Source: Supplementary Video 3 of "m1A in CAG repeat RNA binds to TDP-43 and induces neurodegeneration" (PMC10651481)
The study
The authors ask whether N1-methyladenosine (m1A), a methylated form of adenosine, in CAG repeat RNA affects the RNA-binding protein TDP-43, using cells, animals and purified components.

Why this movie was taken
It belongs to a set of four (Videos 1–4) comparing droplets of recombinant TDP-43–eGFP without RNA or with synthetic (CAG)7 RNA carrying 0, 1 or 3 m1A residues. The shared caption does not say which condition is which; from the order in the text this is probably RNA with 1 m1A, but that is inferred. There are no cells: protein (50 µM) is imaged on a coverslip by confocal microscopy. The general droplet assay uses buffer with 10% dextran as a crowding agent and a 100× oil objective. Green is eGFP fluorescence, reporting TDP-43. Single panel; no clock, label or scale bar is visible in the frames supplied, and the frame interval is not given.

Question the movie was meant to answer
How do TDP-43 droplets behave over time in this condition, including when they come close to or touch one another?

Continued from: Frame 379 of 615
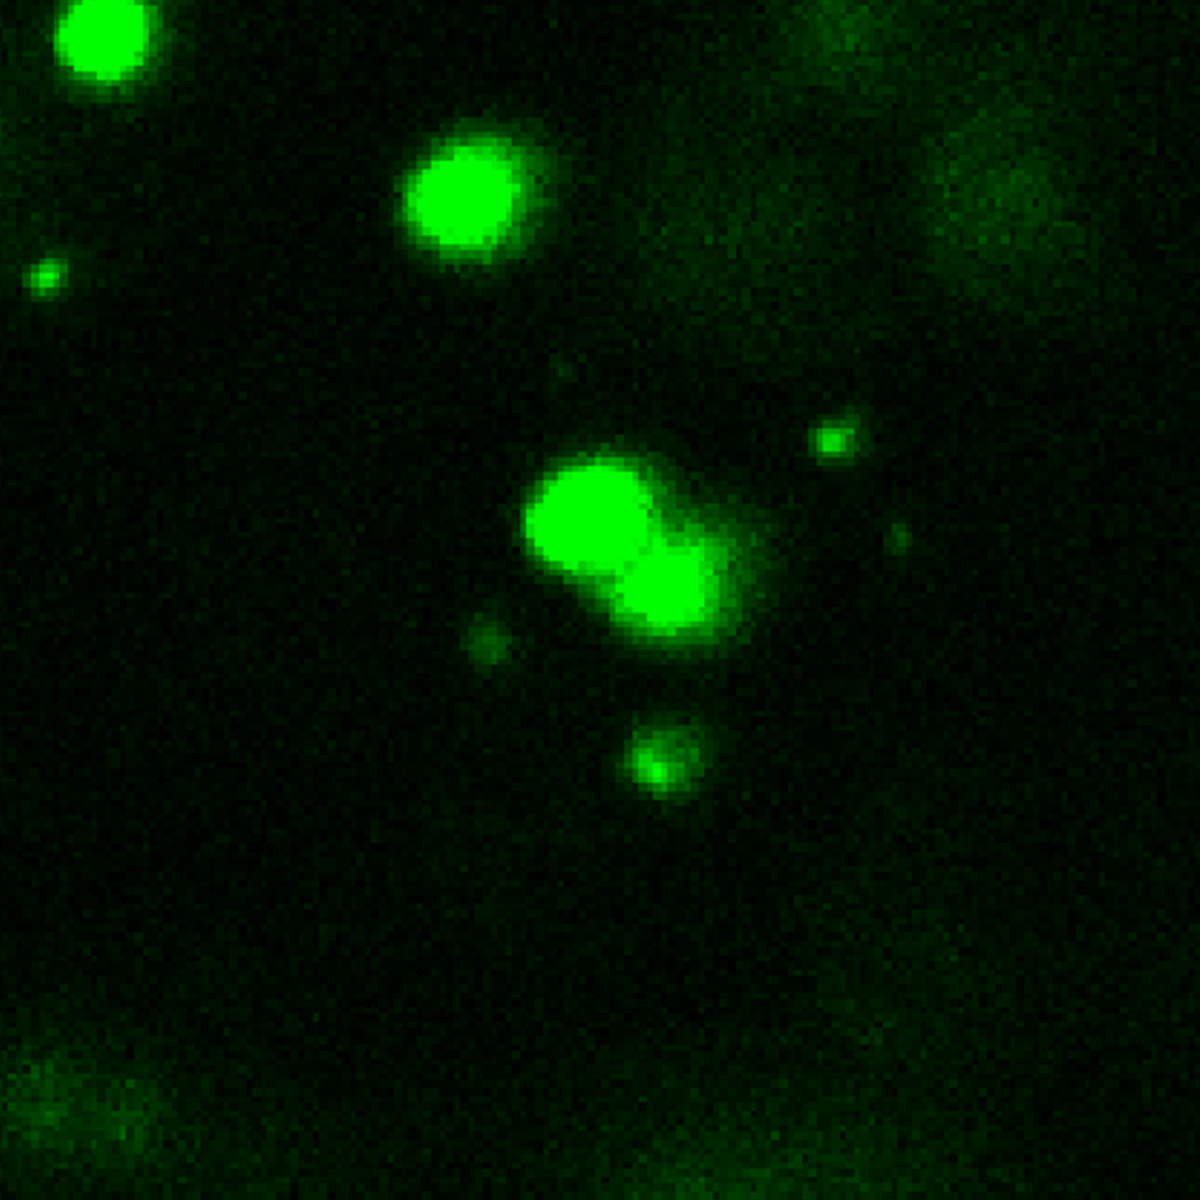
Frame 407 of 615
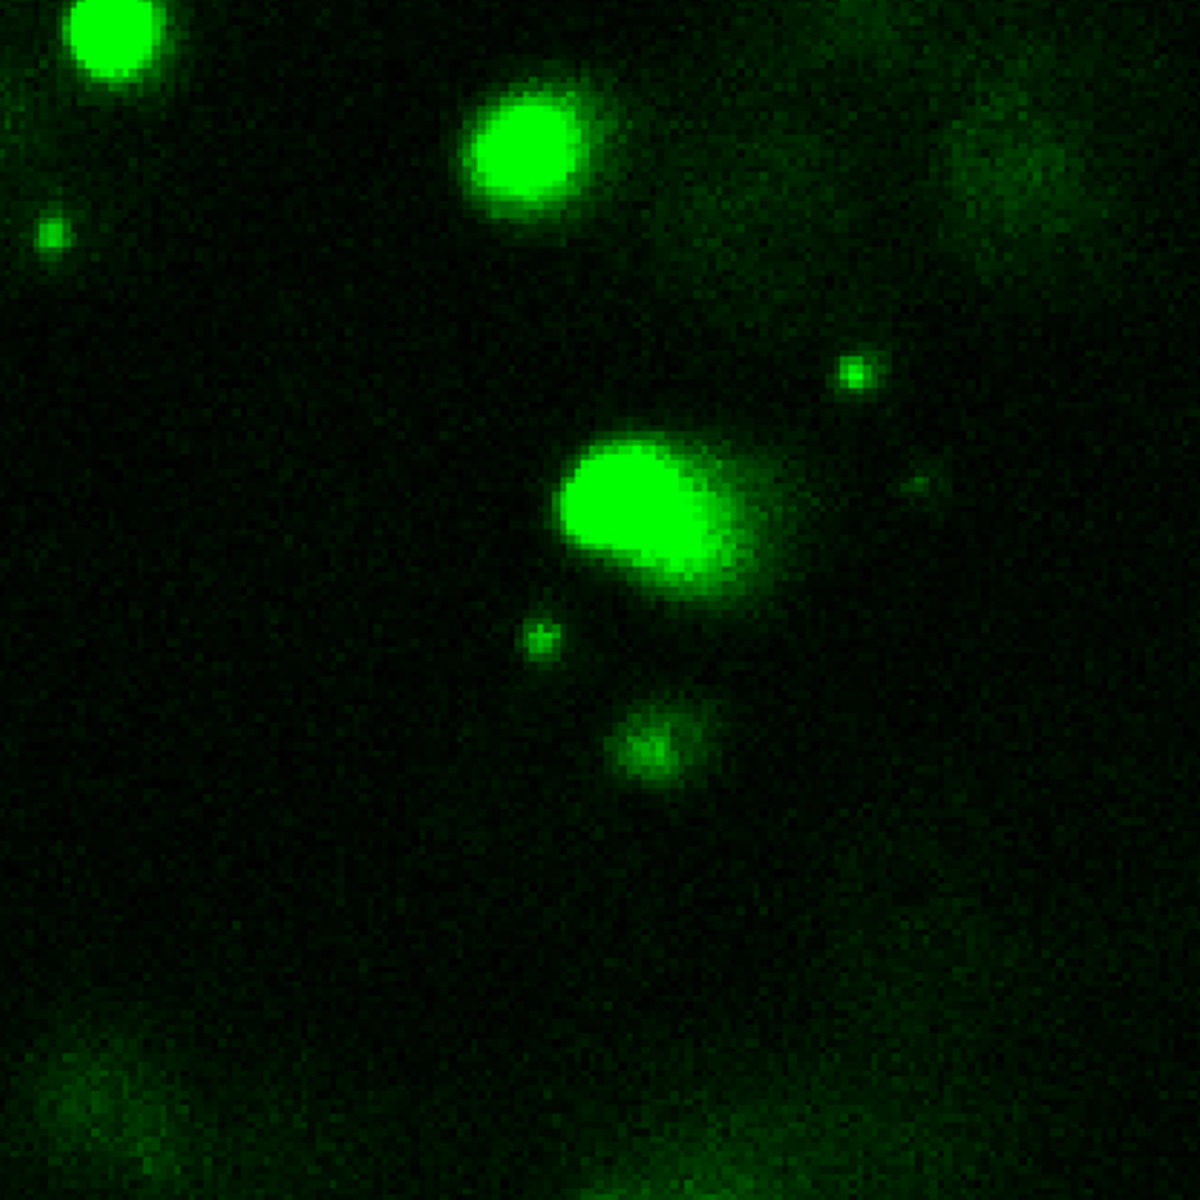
The two large TDP-43 condensates now look like one tapered body, the strongest sign of coalescence so far, though not yet proof. The dim seam between them first fills with bright signal while the notches on either side persist; then the notches become shallow and the pair shortens along its long axis. This order fits a liquid neck widening as surface tension pulls two droplets together, and it makes stuck, rigid partners less likely.

The alternative is that the larger droplet is sliding over or under its partner. Its side stays blurred and grades into a halo, while the partner's far edge stays crisp, so they probably still differ in height, and saturated eGFP would hide a boundary between them. Fusion should carry the body on toward a single sphere; overlap would let two lobes reappear.

Most other in-focus droplets drift in roughly the same direction as the pair, so flow or stage drift carries the field. The small body beneath blurs as a neighbouring speck sharpens, again consistent with changes in height.

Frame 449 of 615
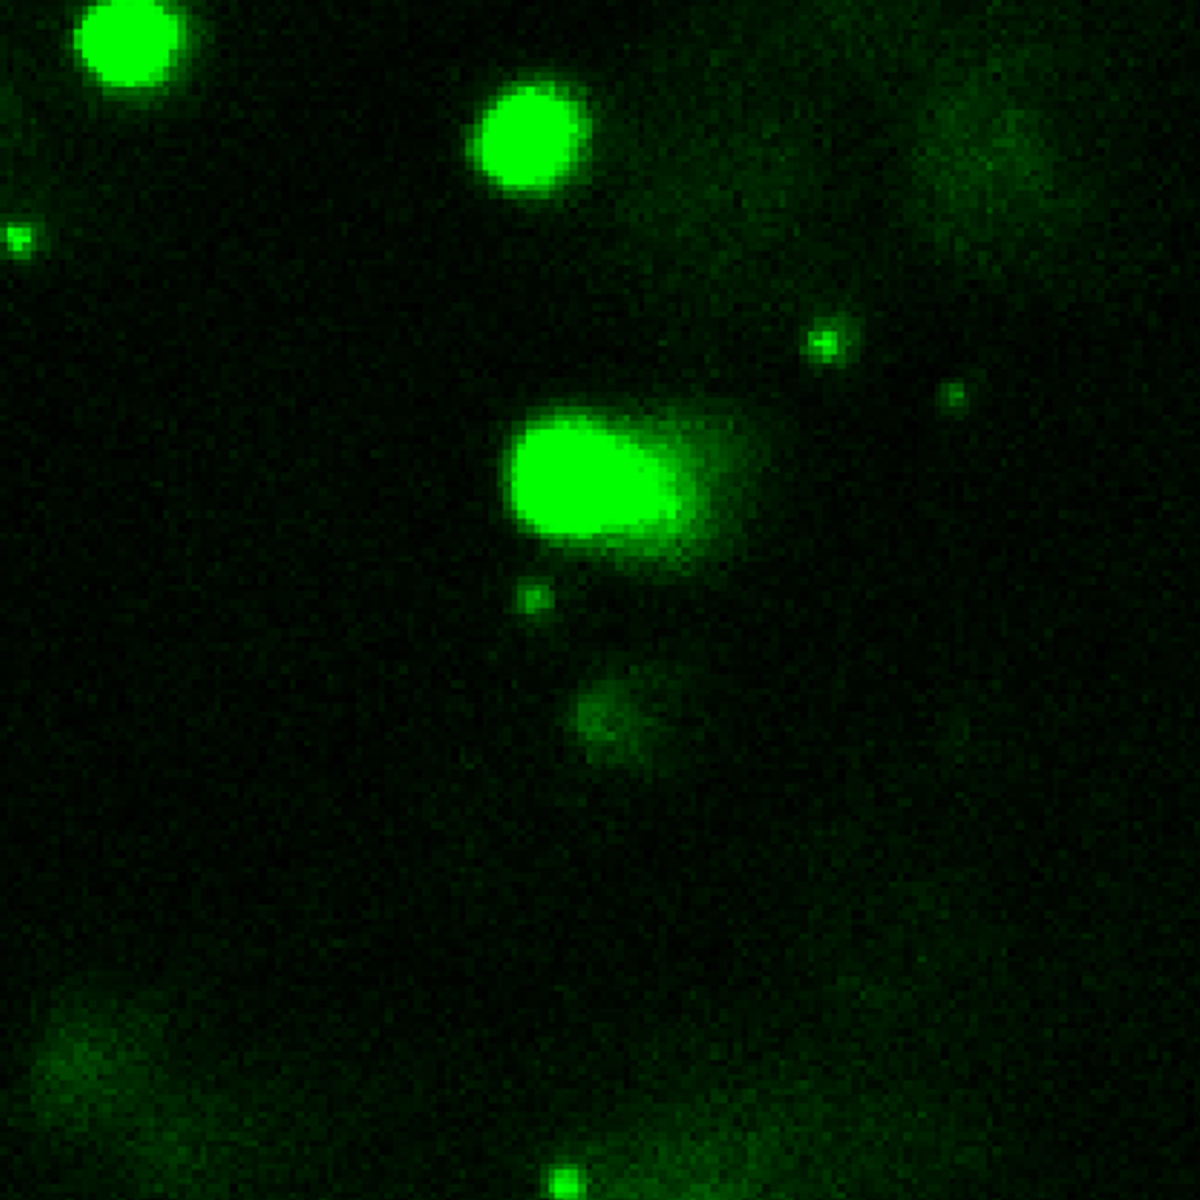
The two large TDP-43 condensates still form one tapered body and have neither rounded into a sphere nor come apart into two lobes, so coalescence remains unproven. They travel and pivot as a unit, most of the turn coming late, while the sharp droplet farther off hardly follows. This makes a chance pass at different heights less likely and favours fusion or adhesion.

The outline does not relax steadily. The bright core shortens while its haloed side spreads, becomes oval, then tapers again with a slight waist. Surface tension should not restore a taper, so changing height or overlap must explain part of this, and the earlier smoothing was weaker evidence for fusion than I suggested. If the droplets have joined, relaxation is slow, as in a viscous or partly gelled network; the unknown frame interval prevents a rate.

A speck drifts closer beneath the pair without merging. The small hazy body below fades as the separate large droplet sharpens, again fitting independent movement through focus.

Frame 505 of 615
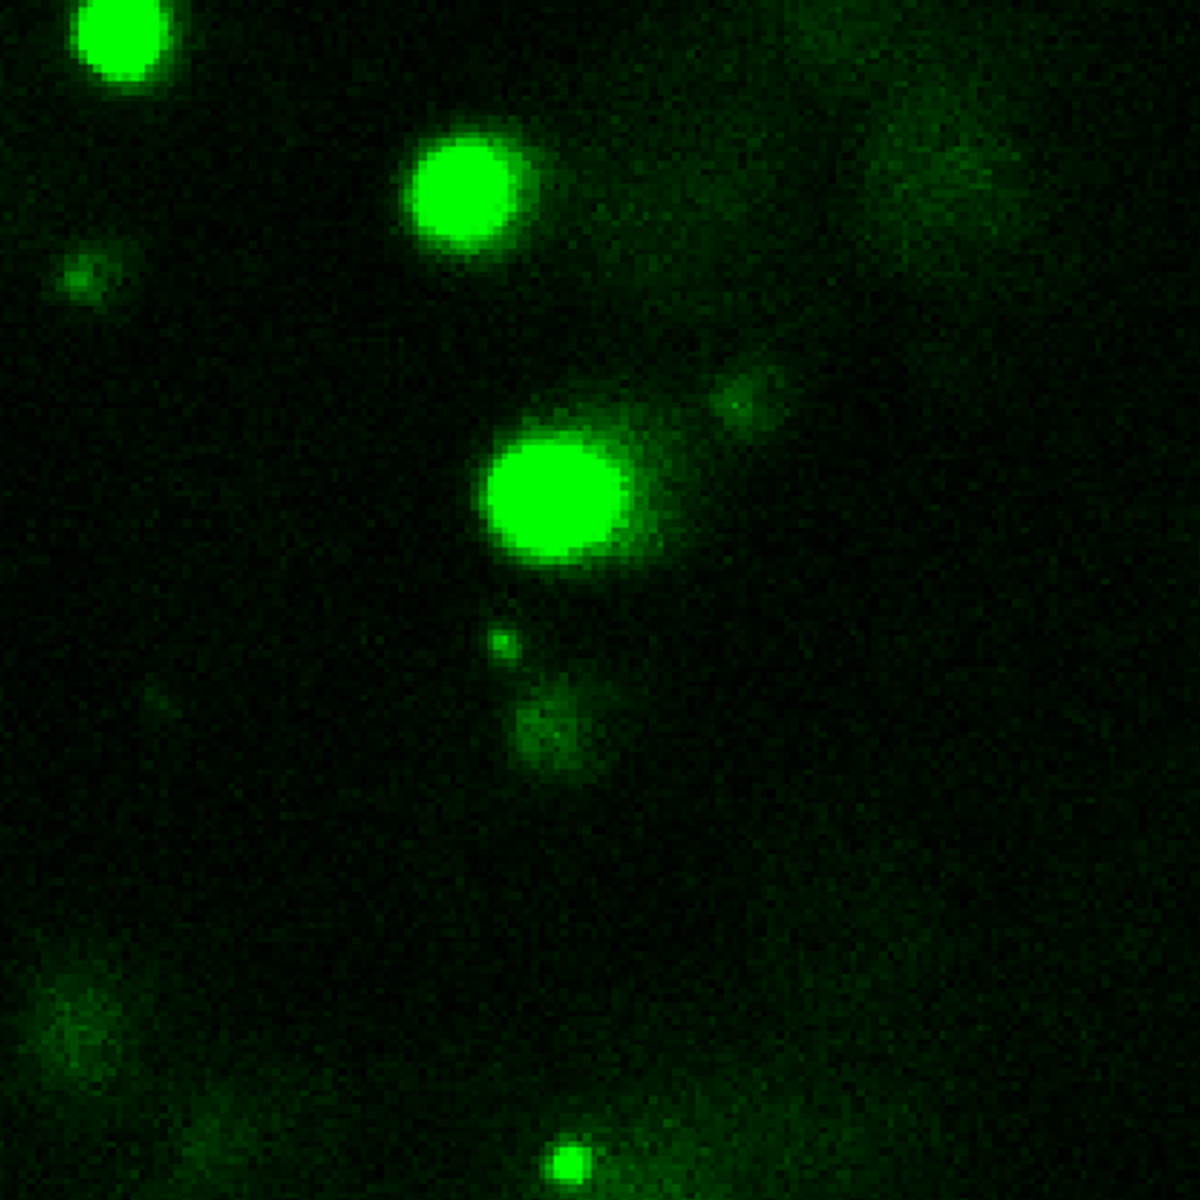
The two large TDP-43 condensates are drawing into a single compact body, as surface tension would do to a joined liquid pair, and this is the best case for coalescence so far. The waist disappears, the bright core shortens along the pair's long axis, and the hazy side retreats. The taper partly returns just before the end, so relaxation is not steady, but the last outline is a nearly round oval.

The core becomes shorter while its width grows only slightly. Material from the second droplet could have been drawn in above or below the focal plane, but that droplet sliding behind its partner would look similar, and the remaining lopsided halo leaves this open. Long-lasting roundness would favour fusion; renewed lobes would favour overlap.

Beyond the pair, the separate large droplet stays apart. One small droplet drifts toward the pair's hazy side as it blurs, while the speck beneath moves slightly away, so neither shows attraction or merging.

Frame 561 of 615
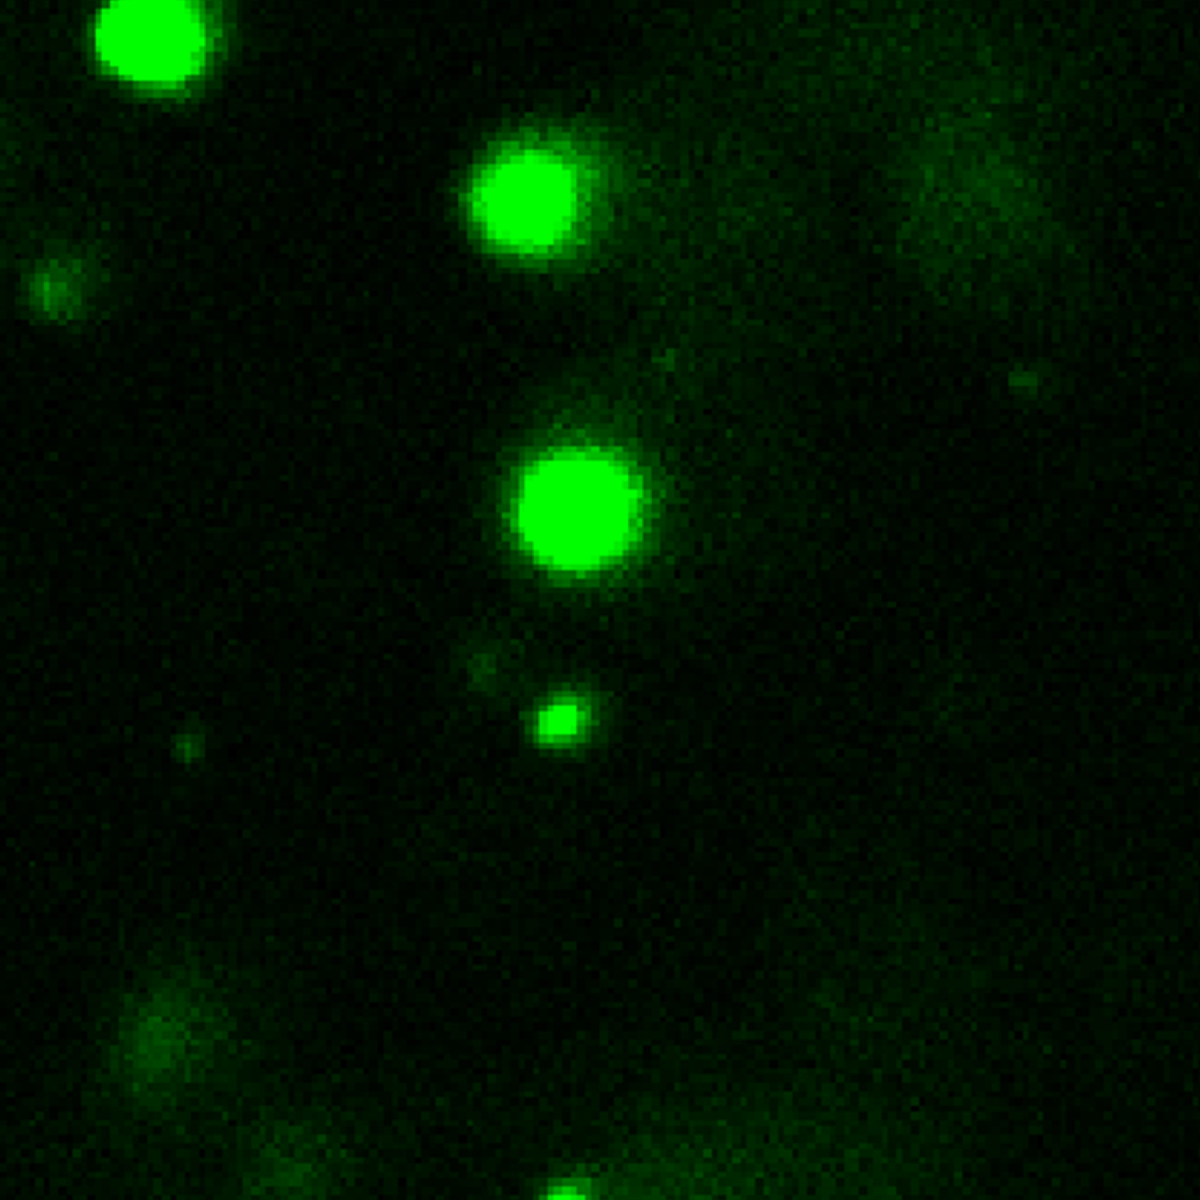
The joined TDP-43 condensates have relaxed into one nearly circular body, the outcome expected when surface tension rounds up a coalesced liquid pair, so fusion is now the better explanation. The core shortens along its long axis while its width hardly changes, the hazy side retreats, and this time neither taper nor lobes return. If it is fusion, contacts between TDP-43 molecules must be breaking and reforming readily enough for the dense phase to flow, though slowly relative to the movie. A body that shortens without widening shows less material in this plane, so full overlap, or the second droplet moving out of focus, is still possible.

The lopsided halo traces the second droplet only in part. The separate large droplet now develops a smaller one on the same side with no partner, from defocus; the pair's halo reached about twice as far at its widest, and now it has shrunk below that of the single droplet.

The small droplet beside the merged body sharpens, then fades at a distance, so it probably left focus rather than being absorbed. Beneath, the hazy body becomes compact as the nearby speck fades, again consistent with independent height changes.

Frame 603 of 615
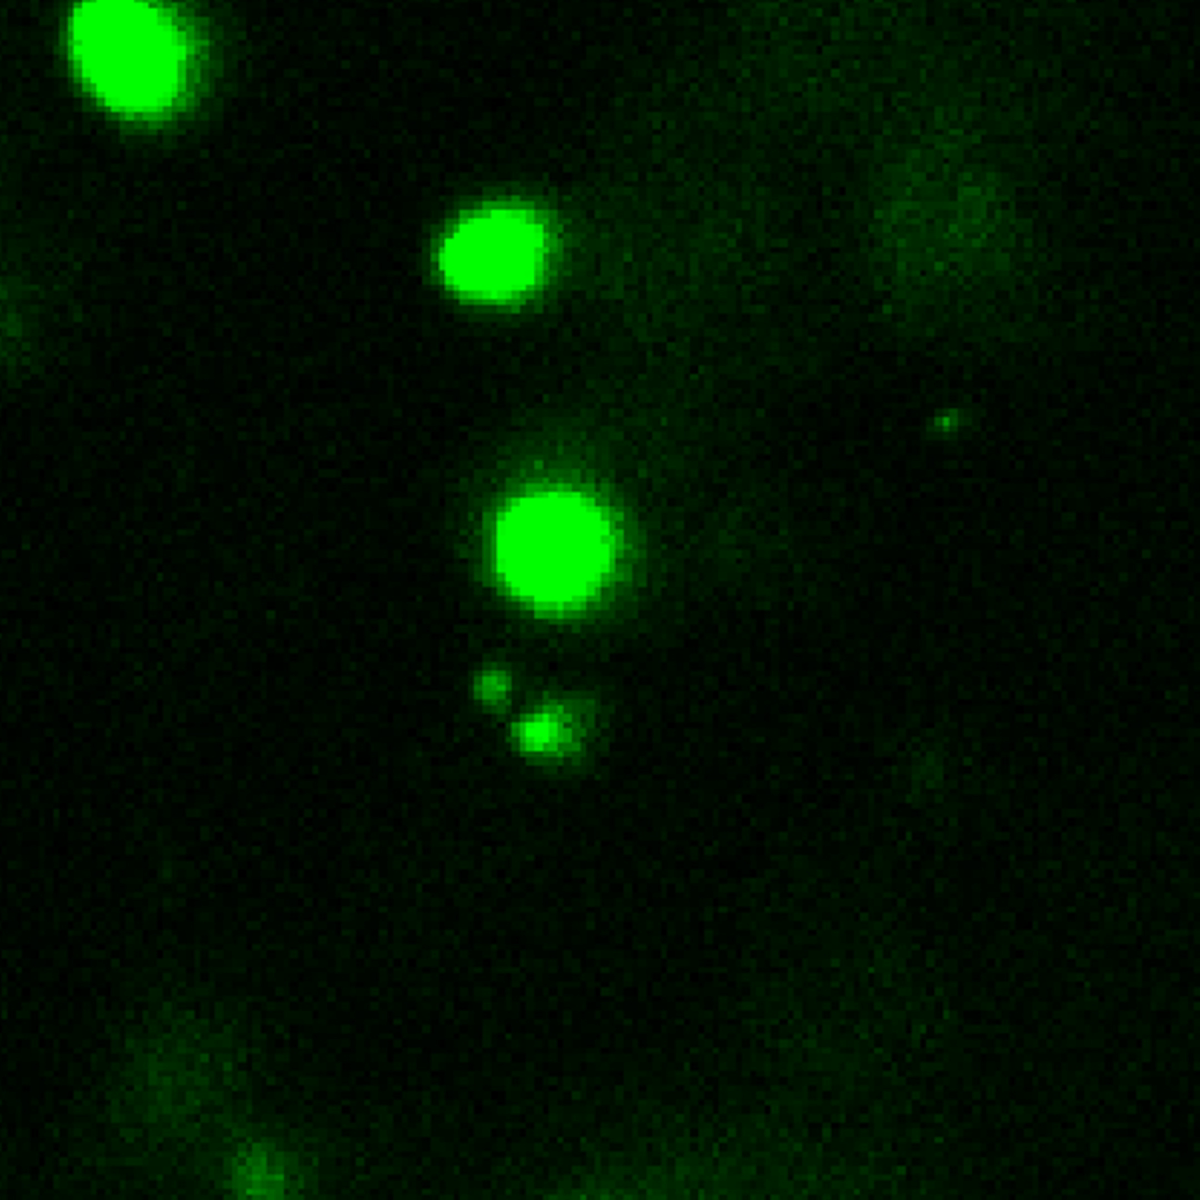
The merged TDP-43 condensate stays a single compact body and ends nearly round, which favours completed coalescence over two droplets passing at different heights. It turns briefly oval toward a faint haze on one side, then recovers without showing lobes. That haze points away from the side where other defocused droplets carry their halo, so it could still be part of the second droplet, or another dim one, out of focus; full overlap is not excluded.

The brief oval says little about relaxation, because the separate large droplet sharpens, loses most of its halo and becomes oval with no contact at all; changing depth or orientation probably affects both.

Beneath the merged body, the speck sharpens and closes on the small condensate, mostly late on, but a dim gap remains, so this new encounter has not yet tested fusion. Most droplets drift the same way, as flow or stage drift would cause. Any effect of m1A on fusion needs the companion conditions for comparison.

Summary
TDP-43–eGFP is already condensed at frame 1. Weak, multivalent contacts, known from other work, hold the dense phase together, and dextran favours it by crowding. The file holds only 44 separate images, each shown for 14 frames, so quick events fall between images. From frames 1 to 323 droplets drift, change height and approach one another, probably through Brownian motion on top of a motion the whole field shares. The two large central droplets nearly overlap at frame 239, separate by 267, and lie almost edge to edge at 323 without fusing. They probably touch by 351, but a dim seam returns at 365 and the pair pivots back. By 407 they form one tapered body, which moves as a unit through 449, compacts by 505, and is nearly circular from about 533 to 603. Coalescence driven by surface tension is the best explanation, and would mean that protein contacts break and reform readily enough for flow. Overlap at different heights, or loss of one droplet from focus, remains possible. Small droplets show no clear fusion. The frame interval is unknown, so no rate can be given.

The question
The movie answers partly. TDP-43 droplets stay mobile, and proximity alone does not fuse them (239, 267, 323). The one prolonged large-droplet encounter probably ends in fusion: two bodies at 323, a joined, tapered body at 407, and one round body at 561–603. That favours liquid-like behaviour over rigid sticking, and it matters because full-length TDP-43 alone often forms round assemblies that fail to merge (PMC12930980). The companions show why caution is needed. In Videos 1 and 2 touching droplets become one compact body and stay so. In Video 4 two large droplets share one outline for about ten images, one of them haloed, and then come apart as two round bodies, so a shared outline is not proof. That Video 4 outline never compacts, however, whereas here it shortens to a circle and never splits. The halfway shapes were unsteady, the signal was saturated, and no depth series confirms a shared interior. One probable event per movie, with conditions not identified in the caption, assigns no effect to m1A.

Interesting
First, the final body looks small for complete fusion. At 603 it is about 10% wider than the larger partner at 323, whereas conserved volume predicts about a quarter wider for two such similar droplets. But a single droplet's apparent width here changes by 10–20% as it moves through focus, and the merged droplet in Video 2 also ends slightly narrower than its larger partner was beforehand. The mismatch is therefore weak evidence against fusion; unsaturated z-stacks with total intensity, or droplets labelled in two different dyes, would test it.

Second, the large droplets stay near each other around frames 323–379 before a lasting join appears, and rounding then takes about 13 images from first apparent contact, against roughly five in Video 2. A solution film, a viscous interior or a stiff surface might delay fusion, but a height difference, a larger second partner or a different sampling interval could suffice. My confidence in a real barrier is low. Optical tweezers could press droplets together while salt and m1A number are varied.

Third, small condensates persist near larger ones, as at 603, without visible absorption. Slow protein exchange might limit ripening, or the movie may be too short. My confidence is low because droplets leave focus; photobleaching recovery and longer three-dimensional tracking would test this.

